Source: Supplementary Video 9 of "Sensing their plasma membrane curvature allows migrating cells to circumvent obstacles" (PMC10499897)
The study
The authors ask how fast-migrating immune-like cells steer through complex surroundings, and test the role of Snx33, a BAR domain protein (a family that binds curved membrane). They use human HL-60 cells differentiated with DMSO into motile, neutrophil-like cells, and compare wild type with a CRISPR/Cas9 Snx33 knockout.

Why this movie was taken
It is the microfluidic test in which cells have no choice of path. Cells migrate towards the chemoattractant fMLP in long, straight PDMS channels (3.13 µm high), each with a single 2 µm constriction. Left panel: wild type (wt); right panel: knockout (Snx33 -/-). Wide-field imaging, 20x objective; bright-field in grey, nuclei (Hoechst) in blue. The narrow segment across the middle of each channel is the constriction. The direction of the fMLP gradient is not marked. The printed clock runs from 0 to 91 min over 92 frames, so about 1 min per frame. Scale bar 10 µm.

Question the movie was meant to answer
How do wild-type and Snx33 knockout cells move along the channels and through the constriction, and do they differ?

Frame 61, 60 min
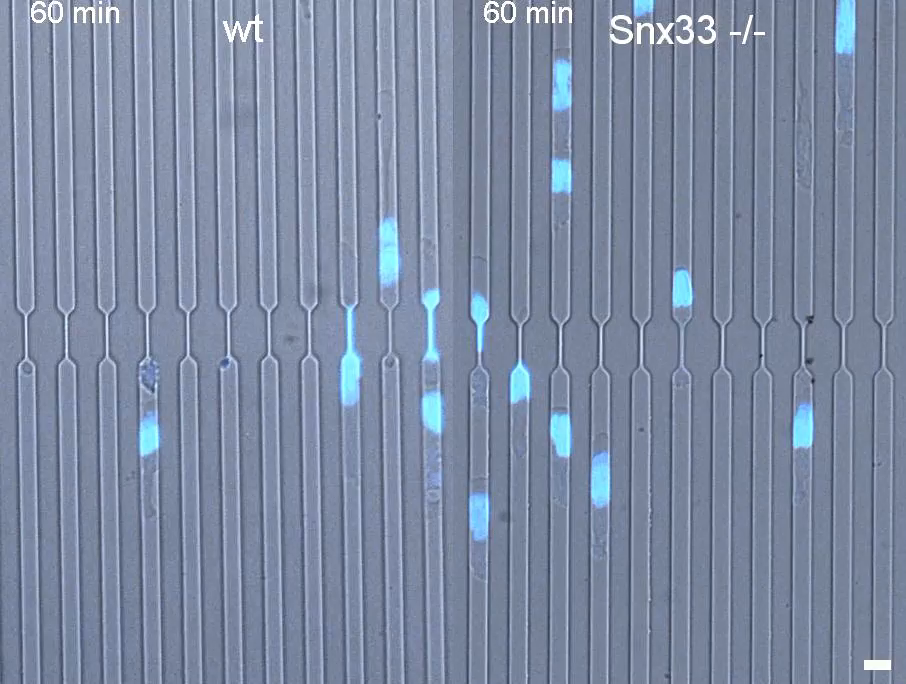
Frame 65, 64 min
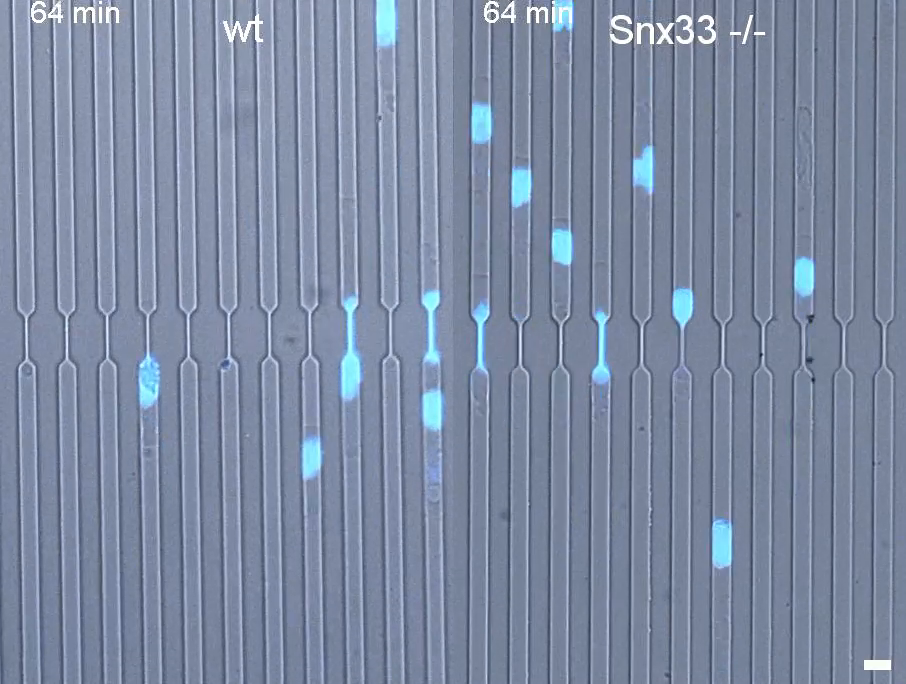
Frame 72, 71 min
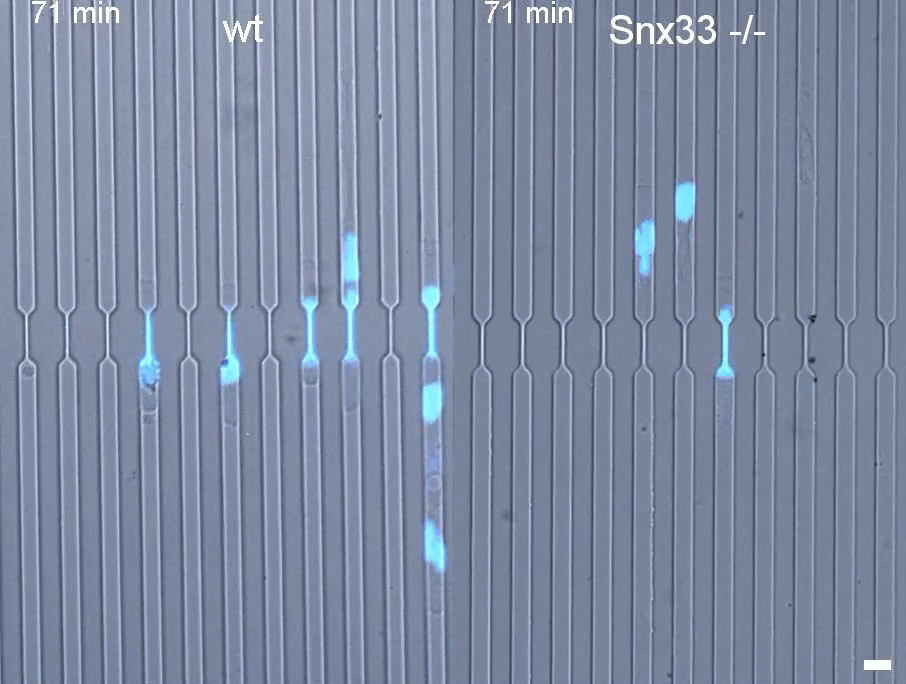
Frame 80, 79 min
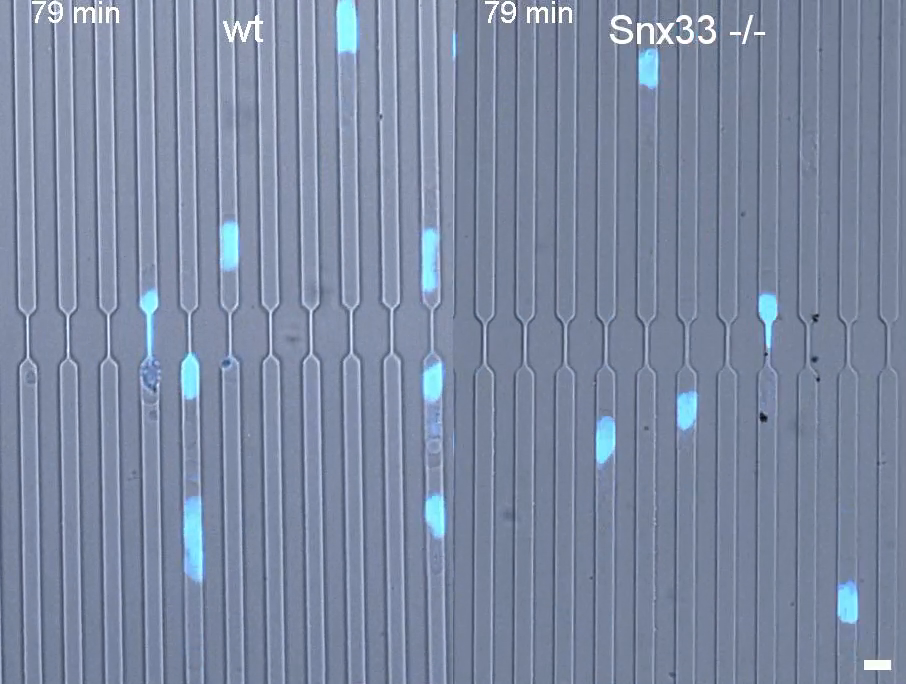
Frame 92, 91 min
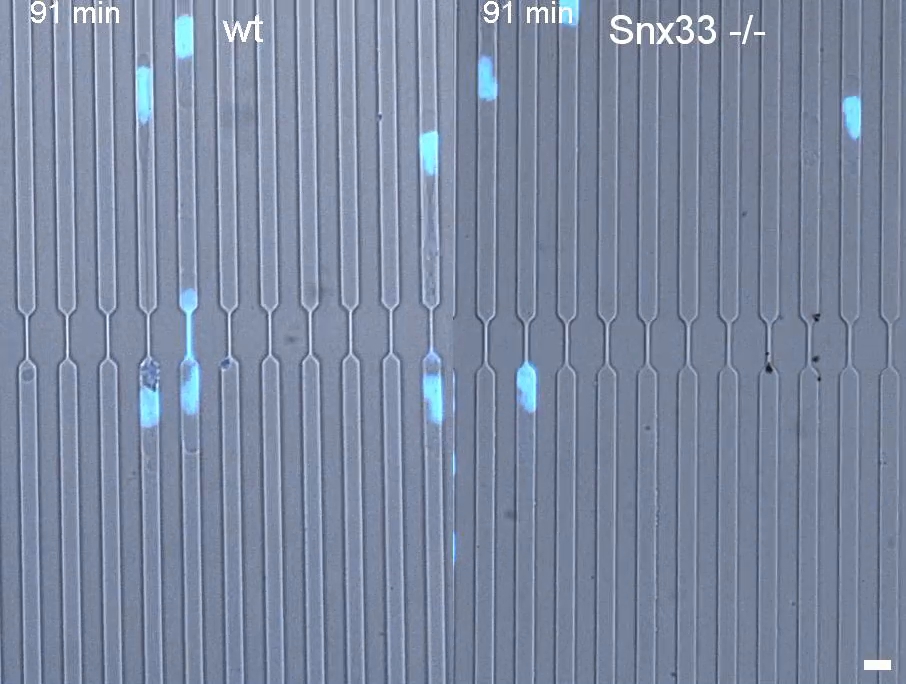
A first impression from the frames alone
A cell behind a plugged neck retreats twice from about the same place, then climbs once the channel clears. The hindmost cell climbs to some tens of µm below the entrance, falls back about 35 µm by 75 min, recovers, falls back again around 85 min from a similar height, and reaches the entrance only after the follower has cleared (by 87 min). A knockout queued behind a slow cell also slid back near 20 min. Inference: cells that fill the channel may block fMLP diffusion, consume fMLP, or raise hydraulic resistance, so cells behind lose polarity or grip. That would make a stalled cell a valve for guidance as well as an obstacle. Direct contact or random slipping could also explain it.

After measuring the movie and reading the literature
Queued cell twice recoils from material ahead
One neutrophil-like cell climbing a narrow channel twice backed away when its front met the material trailing a stalled cell, at a turning point that moved with that material; contact recoil is the likeliest cause but is untested, and other cells meeting the cell ahead did not back away.

What cannot be tested comes first: no movie shows polarity, fMLP or fluid pressure in these channels, so the cause of the retreats is inferred, from one cell and two events.

In the rightmost wild-type channel a nucleus fills the neck until 75 min. A second cell parks behind it, trailing a granular remnant with a round vesicle. A third climbs, falls back 36 µm, climbs, falls back 54 µm, and reaches the entrance at 91 min. The retreats are real; walls and neighbours stay put.

The first reader's 'same place' is wrong. The second turn is 20 µm nearer the neck, and the remnant had advanced about as far, so the gap to it is 10-13 µm both times. By eye, the front abuts it at both turns and clear lumen opens on withdrawal. A turning point that moves with the obstacle suggests contact. The source paper describes contact inhibition of locomotion in these cells on flat surfaces.

Contact is not a general rule here. Of four wild-type cells that met a cell ahead in channels, one reversed; the second cell stood against the plug for 16 min, another only slowed, and one in Video 8 squeezed in behind. Spontaneous reversal also occurs below open necks, and retro-taxis of dHL-60 in fMLP channels is published. I put contact at about even odds.

Loss of guidance by the plug is not sufficient: two cells climbed behind it, the first at 13-23 µm/min. But three of the four turns fall within about a frame of the neck filling or emptying, and a knockout cell slid back 20 µm while its leader filled the neck, then resumed on clearing. Across knockout cells, steps behind a filled neck at nuclear gaps of at least 55 µm had median 13.4 against 22.3 µm/min, at matched positions (11 against 73 steps). Seven of seven cells measured in both states were slower when it was filled, four of them at those large gaps. Against this, one knockout cell kept 18-20 µm/min, the analysis was post hoc, steps are not independent, and long leader tails may hide contact. Slowing is seen; its mechanism is not.

The paper analysed single cells that crossed the whole channel, so queues lie outside its plots; Supplementary Fig. 12e was unavailable. Verdict: one cell, a probable contact reversal in a channel queue, a new case of a known kind, plus a weak lead on slowing behind a filled neck. A whole-cell label and a tracer or bead in the neck would decide.

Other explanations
1. Filled neck acting at a distance (trapped liquid or blocked fMLP): about 20% as the trigger, more plausible as a modifier of speed.
FOR: three turns near neck changes; KO x=601. KO steps below a filled neck, gap at least 55 µm, y 540-655: median 13.4 (11 steps, 7 cells, 5 channels) vs 22.3 µm/min (73 open steps); p=0.0007, but steps are not independent. Open-neck speed does not vary with position, 20-25 in every bin. Within-cell, 7 of 7 testable KO cells slower, p=0.016; only 4 of these 7 have filled-neck steps at gaps of at least 55 µm.
AGAINST: one KO cell (x=478, f25-27) went 18-20 µm/min behind a filled neck. The first wt climber made 13-23 µm/min behind a neck plugged over 50 min (open median 20.8, IQR 14.0-22.7), and the hindmost cell climbed f68-73 with the plug in place. Slowing is not reversal: 1 KO cell reversed. Leader tails are long.

2. Spontaneous oscillation or retrotaxis: about 22%.
FOR: reversals below open necks; dHL-60 retro-taxis in fMLP channels (PMC7804120).
AGAINST: 0 of 68 scored wt open-neck steps went down more than 3 µm, though this count missed the edge-clipped x=65 reversal. It does not predict the constant gap.

3. Repellent or toxic cue from the remnant: about 5%, untested. The cell approaches it again at f91-92.

4. Drift, focus or splicing: rejected.

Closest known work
Nearest opened: PMC10499897 (source). Same: wt dHL-60 repolarise after contact. Differs: 2D, not head-to-tail in a channel queue.
PMC7804120 (opened, passages): DMSO-dHL-60 in tapered fMLP channels, arrest 18.5%, retro-taxis 7.5%, oscillation 0%. Same: reversal in confined fMLP channels. Differs: scored against channel cross-section, no cell ahead in the passages read.
PMC3773336 (opened, passages): 1D collision assay in neural crest, 180° reversal. Differs: cell type, head-to-head.
Abstract only: PMC10695941 (1D CIL model), PMC11495937 (reversal of tightly confined cells under fluid force), PMC4794234 (attractant depletion leaves followers undirected).
Left as new: a head-to-tail reversal in a queue, repeated by one cell at a turning point that moves with the obstacle; and an untested lead on slowing behind a filled neck.

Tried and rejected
- Both retreats from the same place: rejected, 20 µm apart.
- A plug alone abolishes the climb: rejected, two wt cells climbed behind it.
- Reversal only behind plugs: rejected.
- Contact regularly reverses wt cells: rejected, 1 of 4 cells.
- Position explains the KO slowing: rejected, open speed is flat with position.
- wt filled-vs-open comparison: unusable, 15 of 19 filled steps are from one channel.
- Automatic step scoring missed the edge-clipped slides at x=65 and x=601. Bright-field edge profiles too noisy.

